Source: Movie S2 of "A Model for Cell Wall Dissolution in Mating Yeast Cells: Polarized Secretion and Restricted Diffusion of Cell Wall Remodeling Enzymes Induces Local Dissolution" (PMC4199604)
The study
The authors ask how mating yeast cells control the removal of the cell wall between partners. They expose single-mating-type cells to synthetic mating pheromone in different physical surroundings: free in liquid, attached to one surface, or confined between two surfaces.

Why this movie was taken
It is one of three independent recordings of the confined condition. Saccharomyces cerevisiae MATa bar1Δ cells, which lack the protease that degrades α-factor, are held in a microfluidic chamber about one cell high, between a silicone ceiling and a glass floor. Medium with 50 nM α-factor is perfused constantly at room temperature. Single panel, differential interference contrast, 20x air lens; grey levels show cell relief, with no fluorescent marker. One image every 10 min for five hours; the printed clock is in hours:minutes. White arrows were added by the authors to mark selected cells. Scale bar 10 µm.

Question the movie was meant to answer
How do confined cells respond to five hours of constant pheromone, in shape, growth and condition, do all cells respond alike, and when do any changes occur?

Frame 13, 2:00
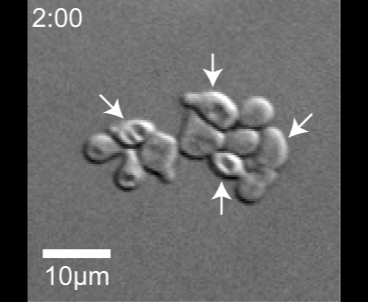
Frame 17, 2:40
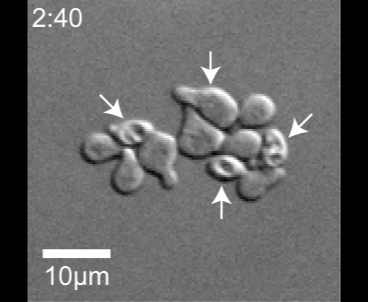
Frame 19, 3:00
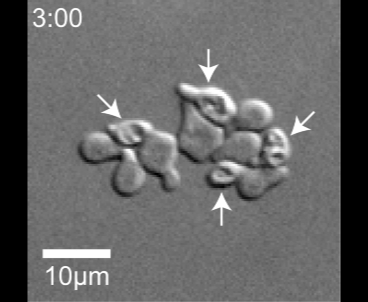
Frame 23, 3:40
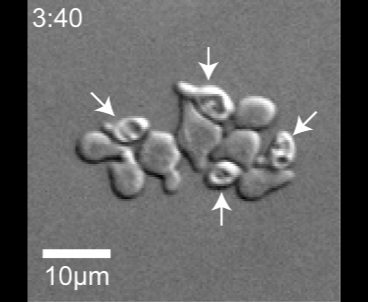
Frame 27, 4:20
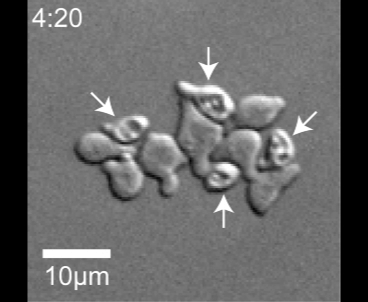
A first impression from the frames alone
Three neighbours change growth or shape soon after the top cell collapses. The top cell collapses between 2:40 and 2:50. The mother's opposite end turns angular at 2:50-3:00 and pointed by 3:10. The small central cell spreads a lobe by 3:00. The upper-right cell, round for over two hours, begins lengthening at about 3:10-3:20 and is angular by 3:50. The notes treat these as separate events. A death could release compression, free space, or spill wall enzymes and other contents that shift neighbours' polarity sites. With one cluster and one death, coincidence is a strong alternative, and steady perfusion should dilute anything released.

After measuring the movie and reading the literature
One neighbour of three repolarises as cell bursts
When one confined yeast cell burst, one of its three named neighbours began growing from its opposite end at about the same time, but across three movies neither new growth points nor cluster movements reliably followed a neighbour's death.

No available test shows that a death redirects its neighbours. The decisive ones, killing a chosen cell while watching a polarity reporter, cannot be run on these recordings.

In Movie S2, yeast packed into a thin chamber with constant pheromone grow projections, and some burst. The first reader saw three intact neighbours change shape after the top cell collapsed. The death is real: intact at 2:40, collapsed at 2:50. But only one of the three neighbours clearly changes with it.

That one is the mother. Its lower edge barely moves for 160 minutes, then advances 0.22-0.30 µm per 10 minutes, while its upper tip, pressed along the dying cell, looks stationary from about 3:00. The turning point is 160-164 minutes, ranges 154-167: at or slightly before the first collapsed frame, so cause and effect cannot be ordered. The same edge stayed still for 70 minutes after the bottom cell beside it died at 1:30.

The small central cell was already elongating, and its lobe appeared as the dead cell below slid 0.66 µm. The upper-right cell had enlarged beforehand and became angular only 50-60 minutes later. Both were displaced or crowded during a cluster shift at 2:50-3:00, part of which began at 2:30-2:40, before the collapse.

Repeats are lacking. Across Movies S1-S3, 7 of 26 projection onsets fell within 20 minutes after a touching death (5.0 expected, p=0.14) and 7 within 30 minutes (6.4 expected, p=0.46). Without the three discovery events it is 5 of 23, p=0.47. A large cluster step followed 1 of 11 death frames, p=0.44; motion was, if anything, higher in the step into a collapse (p=0.08). Power is 0.73 if 40% of onsets were death-driven but 0.32 if 20%, so a weak effect survives. Scoring was by eye and unblinded.

Two results lean the other way: the mother's switch is very sharp, and onsets within 20 minutes after deaths outnumber those before, 7 to 2.

Multiple projections under prolonged α-factor are known (PMC2735001). The source-paper passages and Figures 3-6 concern death rates, polarisation, lysis and mutants, not neighbours. Best reading: independent second projections plus passive shifting of a crowded cluster. What remains new is one coincidence in one cell.

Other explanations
1. Mechanical release: collapse removes support, the cluster shifts, the mother switches ends. For: gaps beside the collapsed cell and a 0.6 µm shift within 10 min. Against: part of the shift precedes the collapse; only 1 of 11 death frames is followed by such a step, p=0.44; no response of the mother's lower edge to the earlier touching death. About 12% for the mother's switch. That the collapse contributed to this one passive shift: about 40%.

2. Released wall enzymes or contents re-aim neighbours. For: only proximity and timing. Against: no clear excess of onsets after touching deaths, responses up to 60 min apart, perfusion dilutes solutes, no reporter. About 3%.

3. Reverse order: the mother's switch or local growth pressure came first and contributed to the lysis. For: break at 160-164 min, motion at 2:30-2:40, weak trend of more motion in the step into collapse (p=0.08). Against: 10-min sampling cannot order events; the collapse itself may cause motion within that step. About 8%.

4. Imaging artefact (drift, focus, splice). Against: scale-bar patch static, neighbouring patches move differently, the mother's advance continues for two hours. Under 2%.

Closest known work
PMC2735001 (opened, passages): nearest. Prolonged α-factor induces multiple projections, cited there as sequential; in engineered cells preliminary imaging suggested the first stops before the second starts. Same: the mother's upper tip appears to stop as its lower end grows. Left as new: only the coincidence, in one cell, with the death of a neighbour it was pressed against.

PMC4199604 (opened, passages): same movies, pheromone-induced lysis under confinement; no neighbour response in the passages read.

PMC12363806 (opened, passages): wall-integrity control at mating contacts; notes compressive stress or wall damage can transiently depolarise growth. Differs: mating pairs, no bystander response.

PMC10569529 (not opened; abstract): polarity sites relocate erratically before stabilising. A lead only.

PMC5790295 (not opened; abstract): mechanical feedback sustains projection growth. A lead only.

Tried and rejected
Watershed on reconstructed DIC and radial contours failed, so no areas are used. Fixed-line kymographs mix growth and displacement, so patch tracking and edge tracking were added. The upper-right width from frame 18, the left-daughter track and the bottom-left daughter track (early frames off the edge) are not used. Onset scoring jittered by one frame gives median p=0.28 (5-95%: 0.06-0.65). The displacement index includes real shape change and is not pure motion. My first draft's title, that a death shifts the cluster, is withdrawn: 1 of 11 death frames. Literature searches found no paper on yeast neighbours repolarising after a lysis; reach is limited.

